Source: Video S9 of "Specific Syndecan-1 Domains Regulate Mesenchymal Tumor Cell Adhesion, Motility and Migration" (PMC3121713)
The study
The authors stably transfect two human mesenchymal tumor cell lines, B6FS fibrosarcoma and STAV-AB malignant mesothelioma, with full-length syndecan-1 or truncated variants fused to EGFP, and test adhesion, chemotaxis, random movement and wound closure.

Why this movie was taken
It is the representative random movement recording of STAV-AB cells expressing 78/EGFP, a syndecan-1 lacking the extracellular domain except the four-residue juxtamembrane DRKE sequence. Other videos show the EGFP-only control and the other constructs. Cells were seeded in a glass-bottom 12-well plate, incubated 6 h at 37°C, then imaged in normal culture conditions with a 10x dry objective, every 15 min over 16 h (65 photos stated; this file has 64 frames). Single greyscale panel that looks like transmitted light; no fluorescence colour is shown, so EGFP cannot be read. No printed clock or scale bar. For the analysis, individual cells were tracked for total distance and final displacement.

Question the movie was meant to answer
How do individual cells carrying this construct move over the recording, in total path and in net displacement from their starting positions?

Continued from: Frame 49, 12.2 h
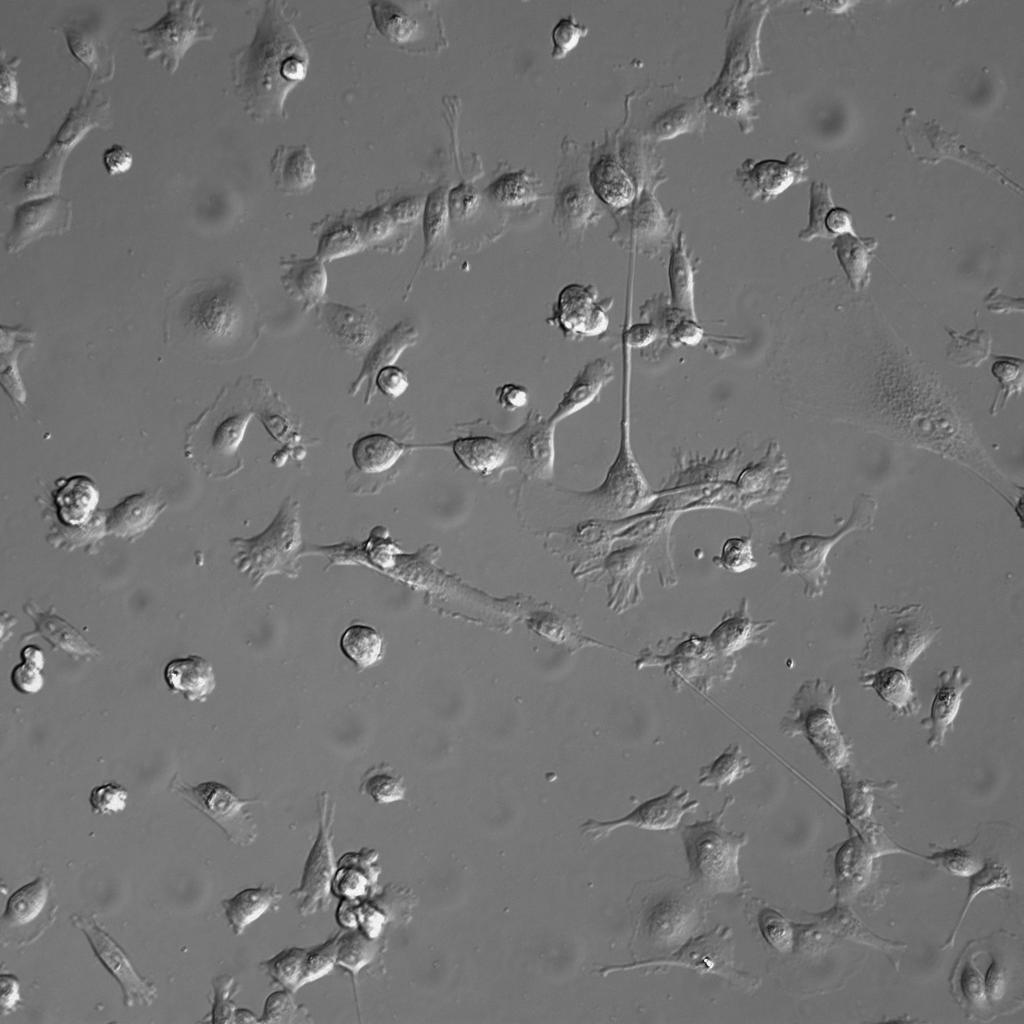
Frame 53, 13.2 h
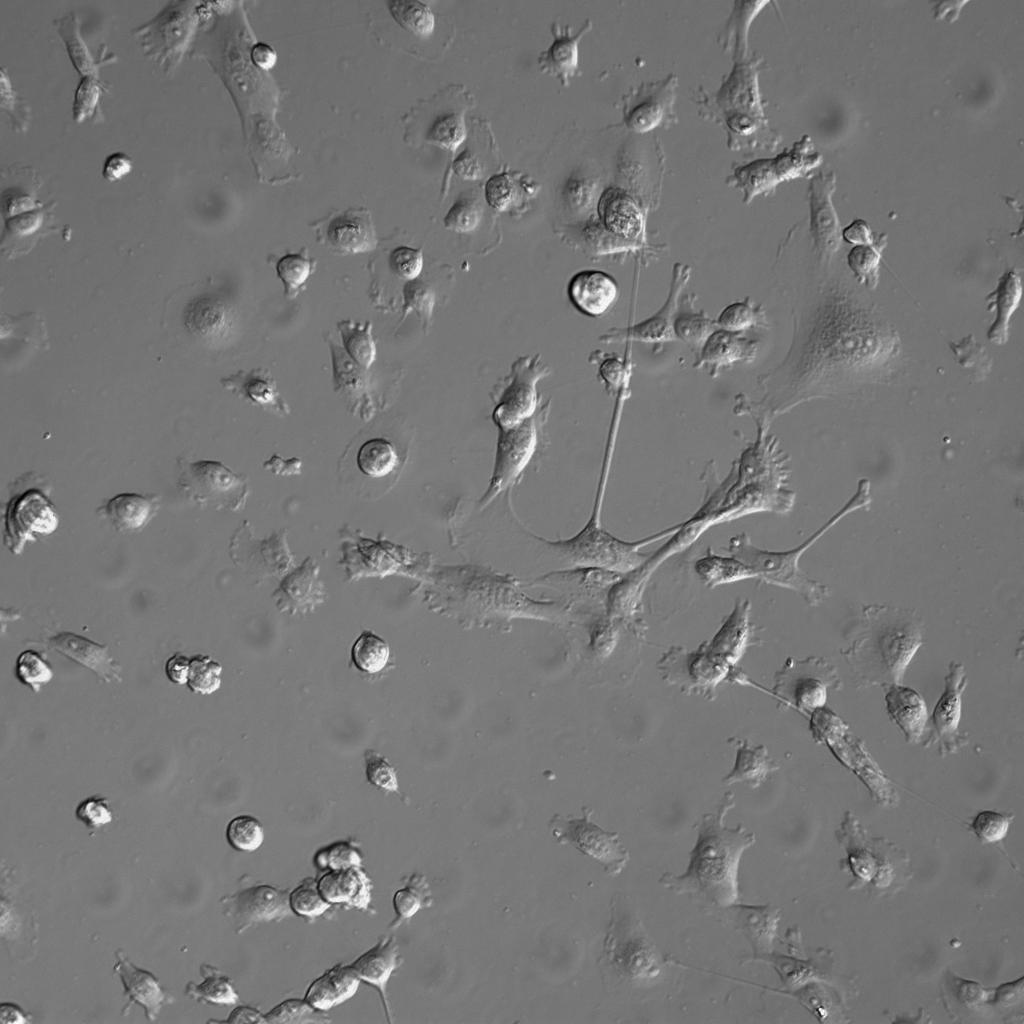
Tethers between cells give way, and freed cells either recoil in place or travel. The very flat cell at right loses its tail by 12.7 h and its nuclei then keep advancing until its margin meets other cells on both sides. Debris barely shifts, so this is true displacement, probably aided by rear release.

The large cell's nucleus again moves away from its anchored tail, which lengthens and thins near its far end. The thread to the round cell on the central group's left fails by 12.7 h. Its remaining cells stretch to bridge a neighbouring clump by 13.0 h, then part by 13.2 h. The long row breaks into singles and small groups between 12.4 and 12.7 h, so it was only a passing association.

A spindle cell at lower left becomes a smooth sphere by 13.0 h, and a lobed refractile body smooths out; mitotic rounding or adhesion loss could explain either. The two daughters at the lower-right edge draw apart from 12.7 h and remain joined only by a short bridge by 13.2 h, so sisters, like unrelated neighbours, are slow to give up their last contact.

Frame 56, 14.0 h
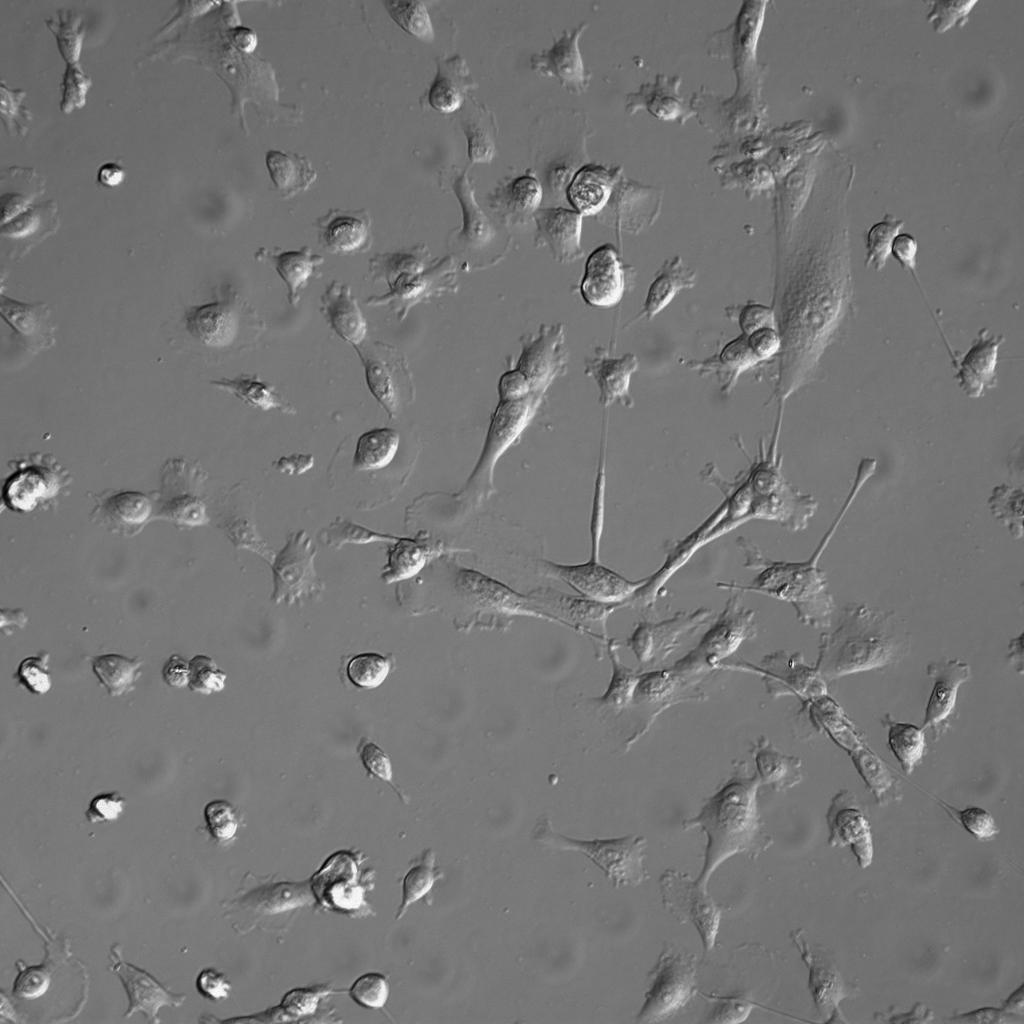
The largest cell is at last drawing in its tail. The thick part of the stalk shortens toward the body from 13.7 h, leaving a fine thread past the small cell on it. The distal anchor has not visibly failed; cytoplasm is probably being pulled forward by myosin while the membrane stays attached. Its body shifts only a little, so tail shortening is not yet displacement.

The very flat cell at right gives up its broad lamella and becomes stretched between the ruffled group above and the clump below, with a trio of small cells against its side. Its nuclei keep moving the same way as before, but only about half as far as in the previous interval, so these contacts slow and reshape it without turning it back.

A spindle cell leaves the trio beside it by 13.5 h and compacts behind a small front. A cell also separates from the tip of the upper-left strap. At lower left, the former spindle, a sphere for about half an hour, splits into two equal lobes by 13.5 h, most likely cleavage, and the pair stays together. One sphere with a wide, thin skirt becomes angular, and a larger refractile body becomes pinched without daughters, so blebbing remains open there.

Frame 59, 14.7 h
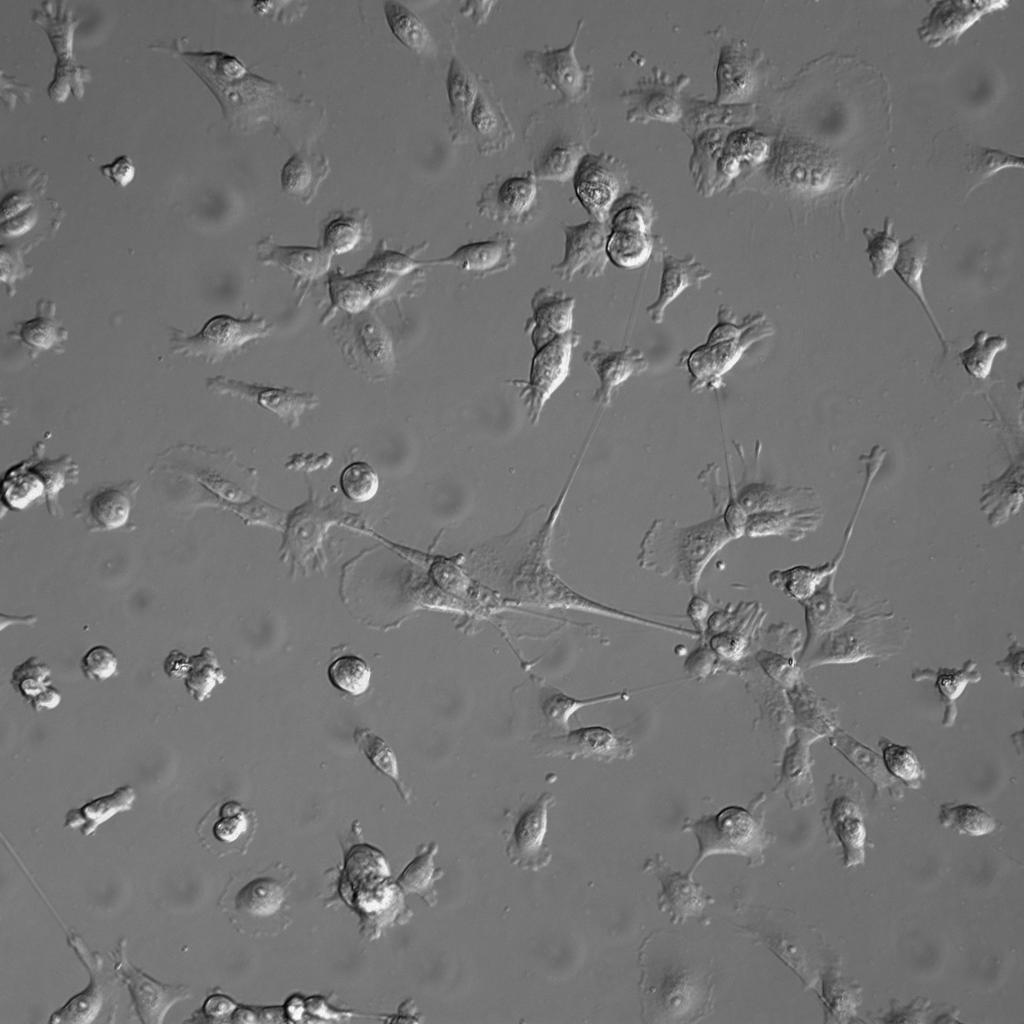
Contraction at rears and shared contacts now gives very different outcomes. The very flat cell at right is the clearest traveller: its lower attachment comes free between 14.2 and 14.5 h, its nuclei run about four rounded-cell diameters up past the ruffled group's underside, and a new thin lamella fans out beyond that group. The run continues in the direction it was already taking, and is one of its fastest, as if letting go of the stretched rear released stored tension into forward movement.

The largest cell draws nearly all its thick stalk into a broadening, triangular body, which shifts leftward, while a fine thread still reaches the refractile cluster. Its cable to the upper part of the right-hand clump gives way between 14.5 and 14.7 h, and a clump cell spreads a lamella into the gap. The chain below snaps by 14.7 h, its halves bunching apart with a thread between them.

The strap below the central group loses its foot and compacts upward. The skirted cell becomes a smooth sphere, and the refractile central body becomes two-lobed, which could be blebbing, overlap or division. The lower-left pair from the 13.5 h split stays as two equal bodies while a shared thin skirt spreads beneath them, as expected of daughters beginning to reattach.

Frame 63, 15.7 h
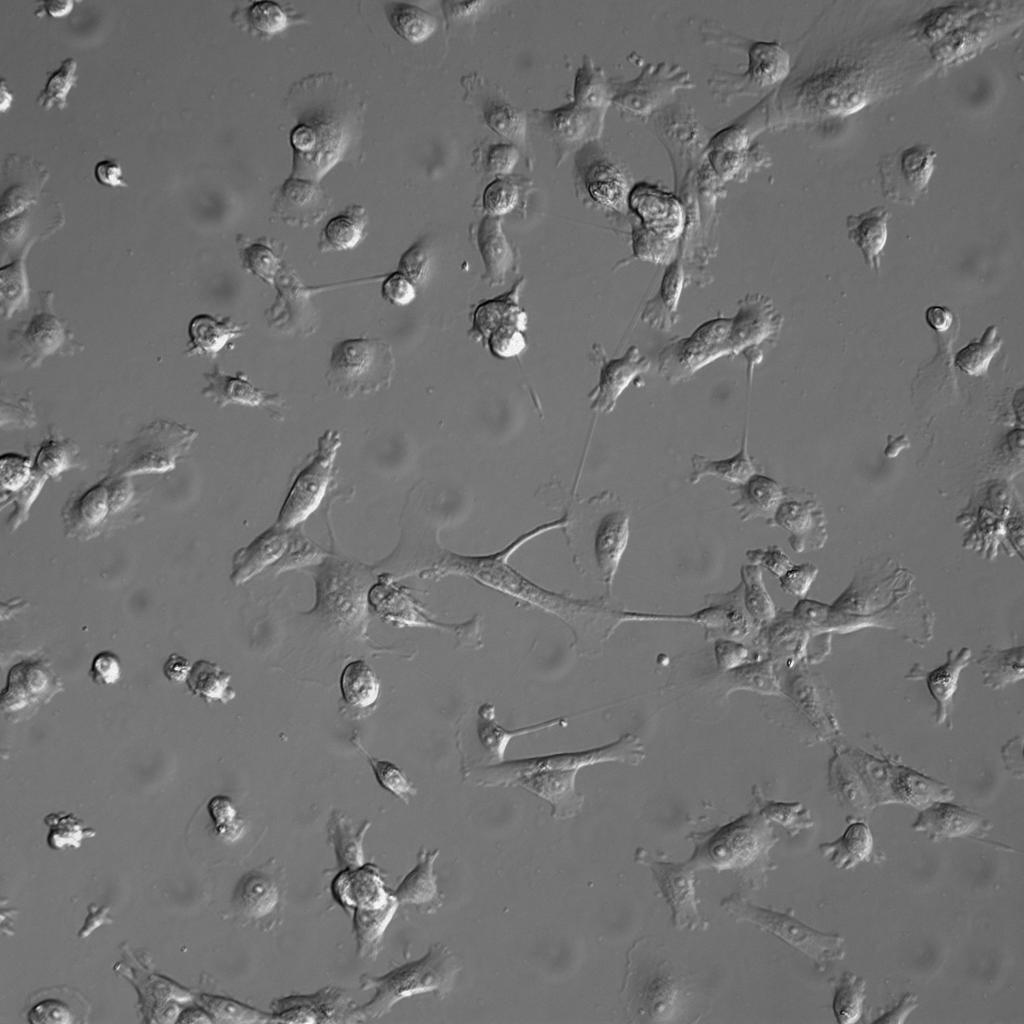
Contact, stretch and abrupt release still govern movement at the end of the recording. The very flat cell carries its nucleus steadily away from the ruffled group and by 15.7 h overlaps the cells at the upper right, its rear drawn into strands. This run is well beyond debris drift. The slender cell at right, taut until 15.5 h, then collapses to a small sphere near its lower anchor, so myosin tension probably outlasted its upper adhesion.

A central-group cell bridges to the compacted pair below by 15.2 h but parts by 15.7 h. The pair rounds up, leaving a strand of its retraction fibre on the substrate.

The largest cell narrows while keeping its upper thread and a stout arm to the right-hand clump, so the cable lost earlier did not free it.

The smooth sphere left of it respreads undivided, and the central two-lobed sphere becomes one oval by 15.5 h, favouring blebbing or overlap over division. Across the movie, reversals, recoil and re-contact probably keep net displacement well below path length for many cells, though comparing this construct with others needs tracking of the controls.

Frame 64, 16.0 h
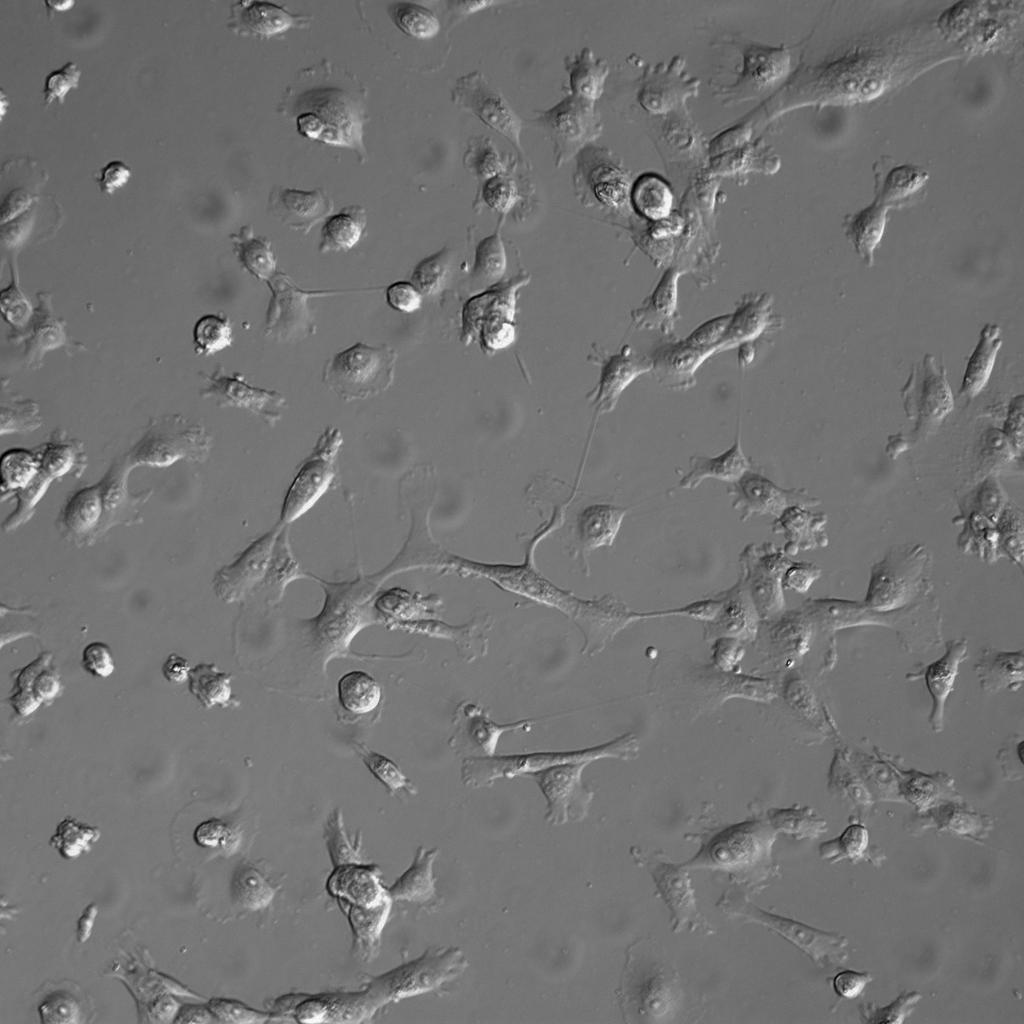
The cells are still cycling between adhesion loss and respreading at the last frame. At right, the slender cell that had collapsed to a sphere is probably the one now flat over its own lower foot, which had stayed spread when the upper end let go; its recoil then hauled the body onto a surviving adhesion rather than detaching it, although the 15-min gap leaves its identity uncertain. The spindle beside the largest cell drops its tail from that cell and broadens into a polygon, as if released tension allowed protrusion on several sides.

In contrast, a lobed body in the refractile cluster becomes a smooth sphere with a smaller one beside it, and another cell at the lower right rounds up. Either could be entering mitosis or losing adhesion. At lower left, the pair from the 13.5 h split shows one rounded body beside a flatter patch within the shared skirt; one daughter may have spread first, but the outlines no longer separate them.

The very flat cell's nuclei advance farther to the upper right, beyond debris drift. The largest cell develops deeper concave edges but stays anchored by its thread and arm. Two single cells at the upper right meet, again ending their free movement.

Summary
These mesothelioma cells crawl through a cycle that probably pairs actin-driven protrusion with integrin anchorage and myosin-driven rear release. At 0.0 h, spreading is uneven, with many cells round or clustered. By 4.3 h many have flattened, and by 8.4 h elongated cells and temporary chains are common.

Fronts are unstable. An isolated spindle reverses its axis by 0.5 h, and the large bipolar cell opens a crosswise front at 3.6 to 4.3 h and again at 6.9 to 7.6 h. Rears often lag: the large cell's body advances from 8.6 to 12.2 h while its tail stays anchored in the refractile cluster.

Contacts form and break throughout. An L-shaped group snaps by 10.4 h, and a long row breaks up between 12.4 and 12.7 h. Freed cells recoil, respread or travel. Rounding has more than one meaning: three cells divide (splitting at 6.6, 7.9 and 10.9 h), others probably do (3.8, 9.9, 10.7 and 13.5 h), and many round up and respread undivided.

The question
The movie answers this for single cells, not for the construct. Cells alternate between hovering and directed runs, so path and net displacement differ widely. With field drift subtracted and nuclei followed by hand every half hour, the large cell's path from 0.0 to 7.6 h is about twelve times its net displacement, which is only about one rounded-cell diameter; from 7.6 to 15.7 h about 70% of its path becomes displacement. The big flat cell with two nuclei, in view from about 5 h, runs outward until about 10 h and then largely retraces that route before continuing past it. Each leg is fairly straight, yet its net displacement from 5.3 to 16.0 h is only about one sixth of its path. Other cells mainly round and flatten in place, such as a single upper-left cell that takes about 10 h to spread into a disc.

The whole field slides by about two rounded-cell diameters before 4.3 h and then stops, so uncorrected early tracks would overstate displacement. Division, contacts and 15-min gaps add identity errors. There is no scale bar, and two hand tracks are not a sample. An effect of 78/EGFP needs the control movies tracked in the same way.

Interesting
1. A retained rear does not prevent a long run. The large cell's most directed travel comes while its tail is still anchored and lengthening (8.6 to 12.2 h), and a thread persists at 16.0 h. I am confident of the anchoring, but not whether it is to substrate or neighbour. Paxillin and cadherin imaging, with laser cutting of the tail, would separate these and show whether release speeds the cell.

2. A side front appears before the old ends collapse. In both crosswise turns, flank protrusion is visible first (3.6 to 3.8 h; 6.9 h) and the end arms withdraw afterwards (by 4.1 and 7.1 h). New protrusion may compete for limited Rac activity or raise membrane tension. The order is clear, but both cases come from one cell. Rac and RhoA biosensors with local photoactivation of the flank would test it.

3. How long a cell stays round may tell mitosis from adhesion loss. The clear divisions and the probable ones cleave after about half an hour as a smooth sphere, whereas one sphere at lower left stays round from 8.6 to 9.7 h, and again from 11.9 h for about three hours, and never splits. Interphase cells can also round after partial adhesion loss (PMC10165398). Daughters may part in little more than an hour or stay together for four. A DNA and adhesion reporter imaged every 2 min would separate the two states and let tracking exclude mitosis.

